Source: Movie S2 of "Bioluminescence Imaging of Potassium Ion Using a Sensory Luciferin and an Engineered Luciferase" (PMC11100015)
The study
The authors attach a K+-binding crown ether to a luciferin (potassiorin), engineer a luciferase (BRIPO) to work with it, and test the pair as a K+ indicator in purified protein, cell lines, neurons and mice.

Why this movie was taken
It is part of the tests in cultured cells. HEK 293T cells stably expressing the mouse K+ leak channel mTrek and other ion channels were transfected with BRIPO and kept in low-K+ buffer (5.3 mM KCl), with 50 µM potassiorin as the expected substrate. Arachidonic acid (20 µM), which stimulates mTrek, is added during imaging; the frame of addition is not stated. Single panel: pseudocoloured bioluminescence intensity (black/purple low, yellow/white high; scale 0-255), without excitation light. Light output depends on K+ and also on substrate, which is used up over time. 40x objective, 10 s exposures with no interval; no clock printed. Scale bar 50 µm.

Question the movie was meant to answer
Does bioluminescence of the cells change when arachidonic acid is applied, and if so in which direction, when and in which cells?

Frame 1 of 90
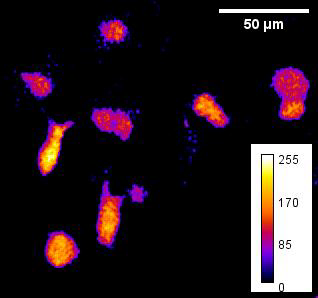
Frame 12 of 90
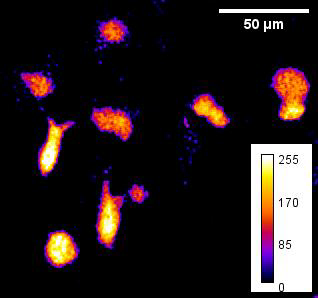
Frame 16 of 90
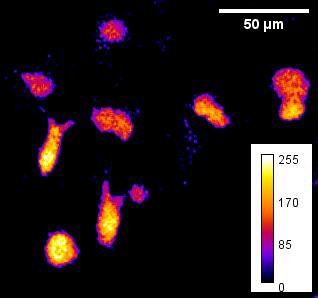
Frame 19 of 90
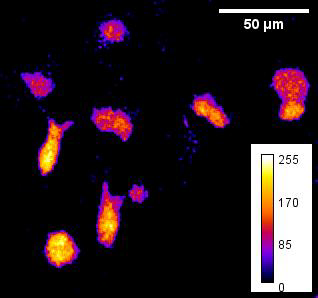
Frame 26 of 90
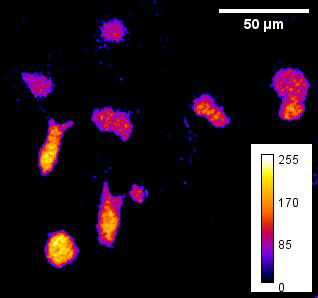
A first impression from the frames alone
A shared jump in light completes within one 10 s exposure, faster than slow channel recruitment and bulk K+ loss would suggest. The frames show every cell brightening between frames 11 and 12, with frame 13 no higher. My earlier measurements gave gains of 19-43% on the displayed scale, in dim and bright cells alike; clipping in the brightest cores would hide part of their gain. A roughly proportional gain across cells of very different brightness looks like a multiplier acting on all of them. The direction fits K+ leaving through mTrek, since K+ loss brightens this indicator. However, bulk K+ can fall only as fast as charge-balancing ion movement allows, and human TREK-1 in HEK cells took about 4 min to reach half-activation by superfused arachidonic acid [PMC11220079]. Inference: part of the jump may come from stirring. Flow could replenish potassiorin and oxygen in a depleted fluid layer above the cells, or the fatty acid could ease substrate entry or act on BRIPO directly. The addition frame is not marked.

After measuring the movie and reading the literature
Glow of potassium-sensor cells jumps within one frame
All nine glowing cells or touching pairs in one movie brightened by about a third between two consecutive 10-second frames and most then faded over a minute or two; the jump is real, but neither its cause nor its true speed can be settled from the movie.

What could not be tested comes first. Separating K+ loss from a probe effect needs vehicle alone, AA in cells without mTrek, AA on the purified BRIPO-potassiorin pair, and a logged addition time. None was found in the material I read, so the cause of the jump is untested.

What is seen is solid. In this one movie 9 of 9 cells or touching pairs brighten at frame 12, by 23-44% (mean 34%), and 8 of 9 peak there. Noise behaves as more photons would, not as a contrast change, in 4 of 5 dim ROIs. Afterwards the cells differ: 7 of 9 are at or below baseline over frames 25-40, but 2 of 9 stay 15% up. The 'proportional multiplier' holds for pixels within cells but not between cells (r=0.27).

The speed is less certain. The trace fits an almost instantaneous rise only if it began at the very start of frame 12, and the spatial pattern changes unusually between frames 11 and 12. Both would fit a pause in recording while AA was added. Relative noise also rises through the movie at flat brightness, so later frames were probably decay-corrected (inference).

If the time axis is right, K+ loss alone is strained. The published titration implies a fall of about 40-65 mM for a 34% gain, and a selective K+ leak needs matching counter-ion flow (inference). But there is no in-cell calibration. The fade is not evidence against K+ loss, because the nigericin movie also returns to baseline; there 0 of 8 responding ROIs peak in their first frame. Superfused AA half-activating human TREK-1 near 4 min is weak evidence, given different dose and delivery.

General stirring or oxygen is disfavoured: DTZ cells show no step (n=42), and potassiorin cells in high K+ dim on average after drug addition, although the upper s.d. band briefly rises. A potassiorin-only supply change, or a fatty-acid effect on the pair, is not excluded.

The paper reports this response. Fig. 4f (n=33) plots a fast onset, 1.05 to 1.30 between adjacent points, then a climb to 200 s and decay over many minutes. The movie field is back near baseline on average by frames 22-24, and Fig. 4e's t2 panel resembles frames 12-13 rather than 21, by eye. That mismatch is the main thing added here.

Verdict: observation confirmed in one movie; the finding is essentially the published response. K+ efflux remains the default, with a potassiorin-specific artefact possible but unproven.

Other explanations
Probabilities overlap; causes can combine.
1. K+ efflux through mTrek alone explains the step (about 40%). For: direction; DTZ flat (n=42); Fig. 4f slow climb after the first points. Against: 40-65 mM in one displayed frame without an obvious counter-ion; AA half-activation of human TREK-1 near 4 min, weak because dose, delivery and species differ and half-times do not bound the first seconds.
2. AA changes potassiorin entry or export, or acts on BRIPO with potassiorin (about 40% as a substantial part). For: speed, within-cell near-multiplicative gain; several NanoLuc substrates are ABC-transporter substrates in HEK293. Against: no direct evidence; between-ROI gain is not proportional; 50 µM outside far exceeds KM 0.66-1.83 µM.
3. Stirring, oxygen, focus or ethanol (about 10%). For: shared and sudden. Against: no DTZ step; potassiorin cells in 200 mM K+ fall to about 0.93 after drug addition; no drift. Left open: a potassiorin-only depleted layer, since DTZ does not test it; and in Fig. S5 the upper s.d. band spikes to about 1.08 near addition, so some cells may brighten briefly.
4. Pause or removed frame at the addition (about 30%): pattern change at 11->12 and the need for onset exactly at the frame boundary. The step stays real; its speed would be unknown.
5. Display rescaling (under 5%): noise test negative in 4 of 5 dim ROIs.

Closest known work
Nearest: PMC11100015 (source, opened). Same field and response; plots a fast onset with potassiorin and none with DTZ. Left as new: only the measured single-frame peak in this field, its mismatch with the plotted mean, and the flux estimate. No new mechanism.
PMC11220079 (passages opened): human TREK-1 in HEK, C20:4 n-6 half-activation close to 4 min under superfusion. Confirms the first reader's citation; current, not K+ content or light.
PMC7154116 (passages): AA increases mouse TREK-1 current in oocytes; no rise time in text read.
PMC3194802 (passages): AA activates human TREK-1 in HEK; no onset time in text read.
PMC6380217 (passages): AA-gated TREK-like channels in stromal cells; no onset time in passages read.
PMC6331434 (passages): fluorescent K+ indicators; gradual response to amphotericin B and ouabain; different stimulus.
PMC7826950 (passages): NanoLuc light varies with ionic strength; possible confounder, argued against by flat DTZ.
PMC10659404 (passages): NanoLuc substrates exported by ABC transporters in HEK293; potassiorin not in passages read.

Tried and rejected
- Additive haze: pixel gain scales with pixel brightness within cells, though ROI-level deltas are nearly constant, so rejected only at pixel level.
- Contrast change at frame 12: noise test against it, 1 of 5 dim ROIs ambiguous.
- Drift, duplicated frames: none.
- Transience as proof against K+ loss: dropped, because 2 of 9 ROIs stay up and the nigericin movie also returns.
- Label-box ROI in S2 and colour-bar-edge ROI in S1 excluded.
- Step at frame 43: five ROIs up 10% or more, two down, with pattern change; unexplained, different from frame 12.
- Searches on fatty acids and luciferase and on rapid AA-driven K+ loss or acidification: no direct precedent in the results returned.

